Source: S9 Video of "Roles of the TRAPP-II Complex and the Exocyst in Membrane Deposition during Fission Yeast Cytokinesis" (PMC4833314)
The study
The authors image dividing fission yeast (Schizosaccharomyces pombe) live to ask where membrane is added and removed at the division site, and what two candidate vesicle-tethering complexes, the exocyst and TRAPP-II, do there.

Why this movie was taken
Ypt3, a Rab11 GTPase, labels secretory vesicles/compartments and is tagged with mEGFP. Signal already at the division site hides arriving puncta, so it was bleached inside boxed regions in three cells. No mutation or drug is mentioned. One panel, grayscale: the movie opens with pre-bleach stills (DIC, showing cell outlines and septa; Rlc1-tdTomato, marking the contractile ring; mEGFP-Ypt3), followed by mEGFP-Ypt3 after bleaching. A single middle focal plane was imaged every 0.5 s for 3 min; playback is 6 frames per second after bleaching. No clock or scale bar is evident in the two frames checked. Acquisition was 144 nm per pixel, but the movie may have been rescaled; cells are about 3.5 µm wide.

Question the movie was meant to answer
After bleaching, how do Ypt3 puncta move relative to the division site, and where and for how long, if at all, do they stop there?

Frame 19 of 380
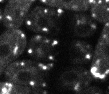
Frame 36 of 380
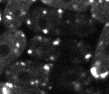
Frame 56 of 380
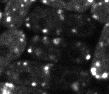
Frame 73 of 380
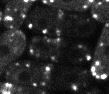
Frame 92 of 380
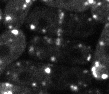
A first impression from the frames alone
A bright immobile compartment breaks into beads, re-forms, then fades away over about two minutes without being seen to travel to the septum. The notes do not follow this compartment. It keeps its place from the bleach onward, stretches and changes orientation (frames 33-44 and 87-92), gains a satellite (109-141), lines up as three beads (150-163), pulls together again (168), then becomes a dim patch and is faint haze by about frames 293-314. Its loss looks stronger than the fall of neighbours' haze, while the compartment near the septum in the sister daughter brightens. One reading is a late Golgi or endosome consumed in place, by maturation or by shedding vesicles too dim to see. Another is FLIP-like exchange: this daughter's soluble Ypt3 was heavily bleached, so GDI-mediated cycling could replace bright Ypt3 on an intact compartment with dark Ypt3. In that case the decay would report Ypt3 residence time rather than membrane loss. Slow defocus is also possible.

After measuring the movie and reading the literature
A Rab11 compartment beads, then loses its signal
In one dividing fission yeast cell, a bright compartment carrying the traffic protein Ypt3 (Rab11) stretched into beads and lost nearly all its signal over about two and a half minutes, but one focal plane and one label cannot show whether it broke up, swapped bright protein for bleached protein, or moved out of view.

Why this compartment dimmed cannot be settled here: there is no z-stack, no second marker and no matched unbleached control. What follows concerns one compartment in one cell.

The first reader's sighting is mostly right. A bright Ypt3 (Rab11) compartment near the old end of the right daughter reorients, gains a satellite, lines up as three beads around frames 148-163, gathers again, and is lost. Corrected for fading of neighbour cytosol, its signal is 0.73 of start at 60 s, 0.28 at 90 s and about 0.1 from 150 s. It was not immobile: it shifted about 1.3 µm by frame 259. Nor did it fade smoothly: 42% of its signal went in 20 s.

I first took that burst as a mark of fragmentation. The same measurement on other puncta removed this argument. At least 40% is lost in some 20 s window by 45 of 63 puncta in unbleached S8 and by 10 of 10 non-septal puncta in the bleached cells, where this compartment has the smallest burst.

What remains for turnover by fragmentation is the beading itself. About 4 of 10 such puncta in S9, by eye, elongate or split shortly before their main or final loss; in S8 I found 1 clear case among the 12 largest losers, and there a piece moves away.

Replacement of bright Ypt3 by bleached Ypt3 is a live rival. Puncta in bleached cells keep a median 0.35 of local signal at 119 s, against 0.615 in unbleached neighbours (10 each, few cells). A second punctum in the same daughter brightened from 662 to 1,145 while the first fell, which speaks against uniform exchange, but it too faded later, from 900 to 83. Leaving the plane is also open: the object does not blur (minor sigma 1.1-1.4 px) and three disc sizes fall together, but a compact object can leave a confocal section. I put fragmentation at about 0.5, leaving the plane at 0.25 and exchange at 0.2.

No carrier was followed to the septum, although septal signal on this side rises. The brightening sister compartment probably lies beyond a completed septum.

The source text and Fig 8 analyse docking at the division plane and do not follow this compartment; S5 Fig was available only as a legend. The nearest opened paper, PMC6703704, already describes budding-yeast TGN cisternae living a few minutes and vanishing by fragmentation. What is left is one possible fission-yeast example, of low interest until imaged in 3D with a marker such as Sec72.

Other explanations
(1) FLIP-like exchange of bright for dark Ypt3 on an intact compartment: about 0.2 as main cause, likely as a contributor.
For: bleached-cell puncta fade more (0.35 vs 0.615, 10 each); both measured puncta of this daughter end dim.
Against: the second punctum brightened by about 1.7-fold while the first fell; loss was stepwise, though stepwise loss is common to nearly all puncta by this measure; one similar unbleached case.

(2) Moving out of the focal plane: about 0.25.
For: single plane, about 1.3 µm in-plane motion; abrupt loss is common and some puncta vanish while compact.
Against: no broadening of the minor axis, 1.1-1.4 px throughout; equal fall in three discs. Neither excludes leaving a confocal section.

(3) Imaging bleaching: excluded as main cause; about 28% against about 90% corrected loss.

(4) Splice, repeat or saturation artefact: no repeats after frame 19; clipping only hides early loss.

(5) Separate puncta meeting and parting rather than one object breaking and re-forming: about 0.4, for the bead episode only. The satellite's origin was not traced.

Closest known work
Nearest opened: PMC6703704 (passages). Budding-yeast TGN compartments (Sec7) live a few minutes; clathrin signal on them fragments into tubules/dots that scatter while the Sec7 compartment shrinks and becomes invisible; the authors conclude TGN cisternae disappear by fragmenting into carriers. Same: minutes-long life, fragmentation, disappearance in place. Different: S. cerevisiae, 4D two-colour imaging, Sec7/clathrin rather than Rab11, no bleaching. Left as new: only that one fission-yeast Ypt3 compartment, in a bleached cell, looks similar in one plane.

PMC9671497 (opened at passages): Ypt31/32 (Rab11) at the late Golgi, vesicle formation at Ypt31-positive compartments; cites Pantazopoulou et al. 2014 on late Golgi maturing into RabE (Rab11) carriers in Aspergillus, probably closer, but my search did not return it and it was not opened.

PMC10629694 (opened at passages): S. pombe Pik1/Sec72 trans-Golgi localisation; the passages read do not follow Ypt3 compartments.

PMC10950332, PMC6504898: search abstracts only.

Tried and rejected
- Burst loss as evidence for fragmentation: dropped. 45 of 63 S8 puncta and 10 of 10 S9 bleached non-septal puncta show at least 0.40 loss in 20 s by fixed disc.
- Per-region punctate totals: bleached 0.02-0.42 at end, but unbleached 0.03, 0.34 and 1.09, so not usable alone.
- Automated S8 persistence tracking: hops between neighbours; its 34% drop-out figure is not used.
- Exponential fits: haze fit degenerate, compartment fit gave a negative plateau; no half-times reported.
- Septal budget: direction fits transfer, not decisive in one plane.
- Width as a defocus test: no broadening, but cannot exclude leaving the section.

